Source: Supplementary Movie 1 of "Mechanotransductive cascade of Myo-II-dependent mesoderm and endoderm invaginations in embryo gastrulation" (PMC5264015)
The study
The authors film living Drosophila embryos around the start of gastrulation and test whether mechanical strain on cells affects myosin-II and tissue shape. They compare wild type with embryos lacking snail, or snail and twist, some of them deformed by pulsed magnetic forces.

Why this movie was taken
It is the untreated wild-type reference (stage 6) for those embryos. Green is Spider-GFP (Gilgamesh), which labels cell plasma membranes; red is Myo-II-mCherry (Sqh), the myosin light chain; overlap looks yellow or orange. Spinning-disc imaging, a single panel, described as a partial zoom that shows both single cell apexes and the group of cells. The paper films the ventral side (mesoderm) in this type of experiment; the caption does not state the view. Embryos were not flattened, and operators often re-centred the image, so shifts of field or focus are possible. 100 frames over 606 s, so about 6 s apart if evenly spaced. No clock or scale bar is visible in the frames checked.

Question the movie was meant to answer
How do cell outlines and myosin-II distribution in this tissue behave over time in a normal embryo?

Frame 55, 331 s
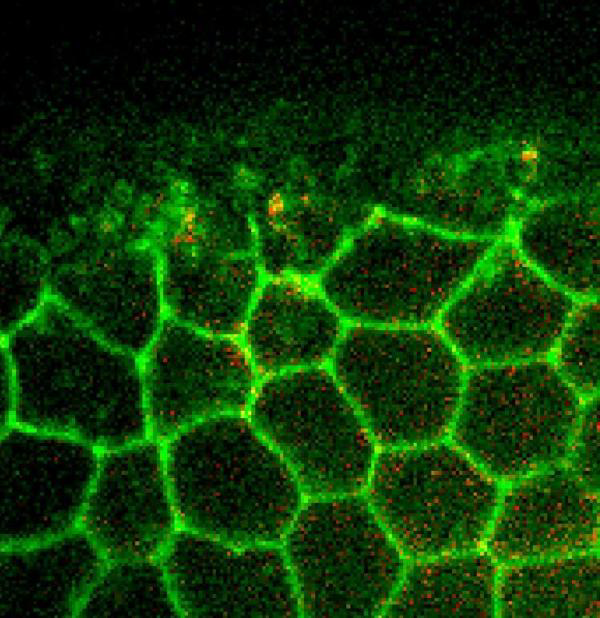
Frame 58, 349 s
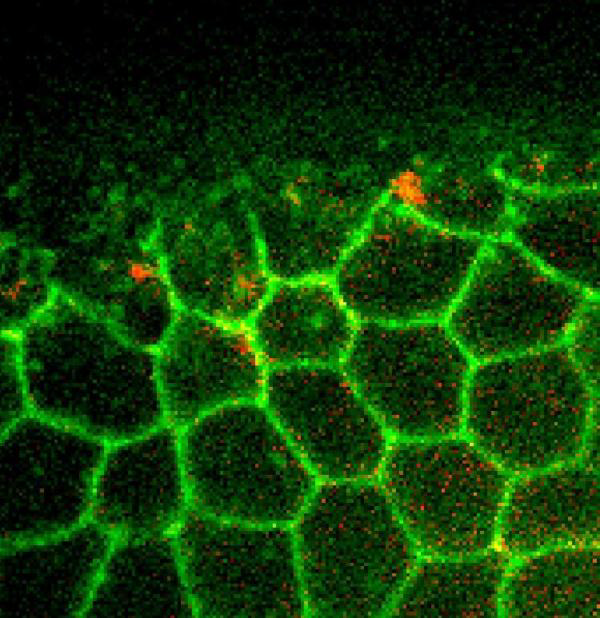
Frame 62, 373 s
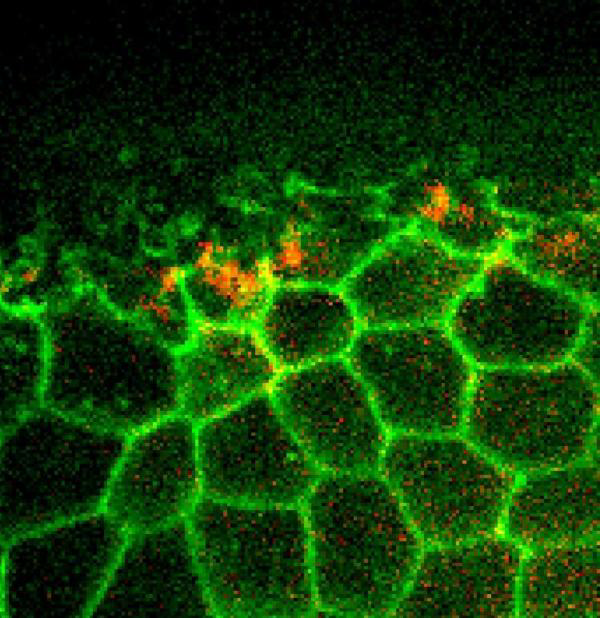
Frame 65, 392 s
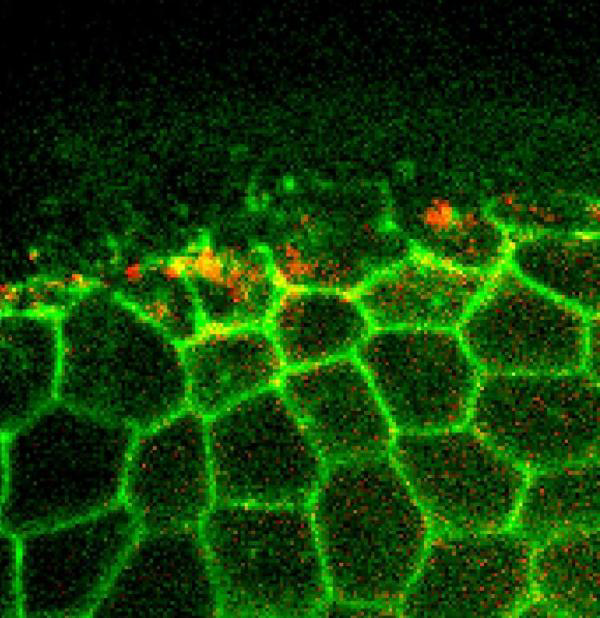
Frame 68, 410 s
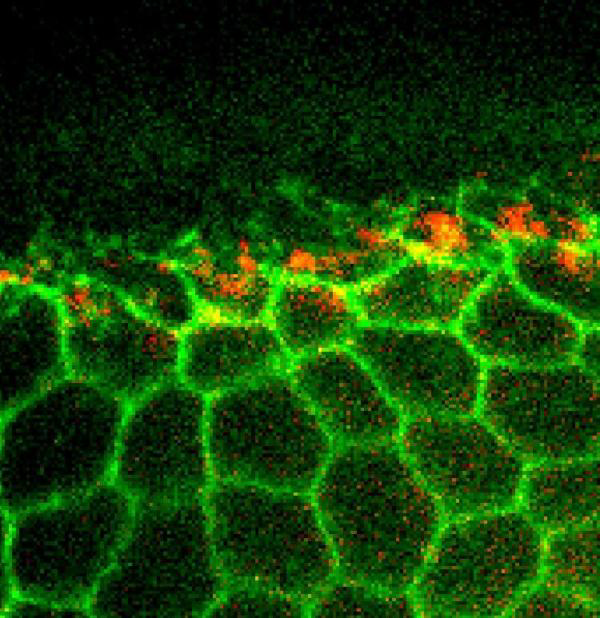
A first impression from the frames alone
Deeper cells shorten across the future fold before medial myosin is visible in them. Seen: cells inside the active row become shorter toward the edge while keeping much of their width, and clear Sqh-mCherry clusters are absent from their sections. Earlier notes measured up to about half the area lost. Passive pulling toward the edge alone should lengthen them that way. Inference: constriction at an apex above the section, compression between rows moving at different speeds, or cells leaning so they are recut. Shape change preceding local recruitment is the order a strain-feedback model needs, although this movie cannot show cause.

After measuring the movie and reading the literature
Deeper cells narrow before myosin enters the plane
In normal fly embryos, cells just inside the bright contracting edge are seen to narrow across the future fold about one to two minutes before the motor protein myosin shows up in them, most likely because this single optical slice runs below the cell tops where the myosin sits.

What cannot be tested comes first: no movie has a z-stack over the narrowing cells, so whether myosin sits above them is inferred.

The first reader saw cells inside the myosin-rich edge shorten across the future fold without myosin clusters. That is real. In the main movie 5 of 5 inner cells lose 15-29% across the fold and 29-51% of area by frames 72-75, and 4 of 5 lose less along it (cell 22 is clipped; cell 28 shrinks equally both ways). Clear clusters come at frames 76-81 in three and not by frame 82 in two. Faint red rises begin earlier, at frames 59-70 in three, so the cells are not strictly myosin-free.

It repeats. In Movie 4, 36 of 36 tracked cells narrow; of 33 that gain red, 31 narrow first, with a median lag of 16 frames, about 98 s. Movie 9, which has no myosin channel, shows the same narrowing, and 0 of 93 cells in untreated snail RNAi do.

The order probably reflects the optical plane. In Movie 4 the lag lengthens with distance inside the embryo outline (rho 0.55, n=33; 6.5, 16 and 17.5 frames in successive zones), because red onset shifts with distance (rho 0.61) while narrowing onset does not (rho -0.15). Red onset follows membrane signal filling the outline, as expected when the cell top enters the plane, even after allowing for cell shrinkage (partial rho 0.64, n=29), and not the cell's own narrowing (rho 0.20, n=24). The paper's Fig. 3e shows the same wild-type field at two heights: medial myosin clusters in the apical plane largely vanish in the sub-apical one. The authors imaged outlines 3 um below the apex in unflattened embryos, and other workers project myosin above the membrane slice.

Evidence against: distance from the edge is also tissue position, so real spreading of myosin would give a similar pattern; the membrane proxy includes blur; in rim cells 13 and 19 area falls 3-6 frames before red although the across-fold axis and red coincide; the frame-wide red profile and the red-versus-x test did not support a rim.

The narrowing is textbook anisotropic constriction. Strain before recruitment is neither shown nor excluded, and tilt alone fits poorly because it should lengthen sections across the fold. What remains is a caution: in these single-plane wild-type movies, myosin timing should not be read from cells away from the rim. Stacks with projected apical myosin would settle it.

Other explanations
1) Narrowing without own apical myosin (compression or neighbours' tension), then recruitment (strain feedback): about 10%. For: 31 of 33 Movie 4 cells narrow before in-plane red; area leads red by 3-6 frames even in rim cells 13 and 19. Against: red onset does not follow each cell's narrowing time, lag shrinks towards the rim; published flanking cells beside the constricting domain are stretched, not shortened. Cause is untested in any of these movies. 2) Leaning and recutting make the whole change: about 9%. For: flanking and side-constricting cells tilt towards the midline, late frames cut cells lengthwise. Against: leaning about the fold axis should lengthen a section across the fold; these shorten 15-29% (main) and about 50% (Movie 4 band, frame 75). It probably alters the size of the effect; it was not measured. 3) Dim myosin in the plane below a visual threshold: a contributor; 4-SD rises at frames 59-70 in 3 of 5 inner cells. 4) Drift, duplicated frames or segmentation error: about 3%; outlines follow visible membranes, no duplicates, and the code gives a flat result in sna RNAi.

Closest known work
Nearest: PMC3774731 (opened, passages): ventral furrow cells reduce their latero-ventral diameter much more than the antero-posterior one, with graded contractility from the midline. Same shape change; in-plane myosin lag not treated in the passages read. PMC8284804 (opened): constriction defined by minor-axis reduction with dorso-ventral bias; antero-posterior chains read as tensile feedback. Same shape and a related feedback idea. PMC4445457 (opened): graded area loss accompanies myosin pulses; myosin is projected above the membrane slice because the embryo is curved, the step missing here. PMC8896829 (opened): flanking cells stretched and tilted in 3D; opposite sign to our cells. PMC5440693 (search listing only): tissue shape orients actomyosin. Left as new: only a measurement of how long a fixed plane delays myosin in this data set, a methods caution.

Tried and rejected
Main movie as a crop of Movie 4: matches 0.33-0.53 depending on region and smoothing, inconsistent positions. Red-versus-distance profile of whole frames: no clean rim, against or uninformative. Red onset along x in Movie 4: rho 0.35, p=0.09; the column front is ordered only for x=210-510 and right-hand columns catch the bright outer edge. Lower cells 30 and 34 'lengthening': they touch the border, unusable. In Movie 4, 3 of 36 narrowed cells never reach 1.5x red, and in the third row 3 of 5 cells narrow late with no red, consistent with either a deep plane or myosin-free narrowing.

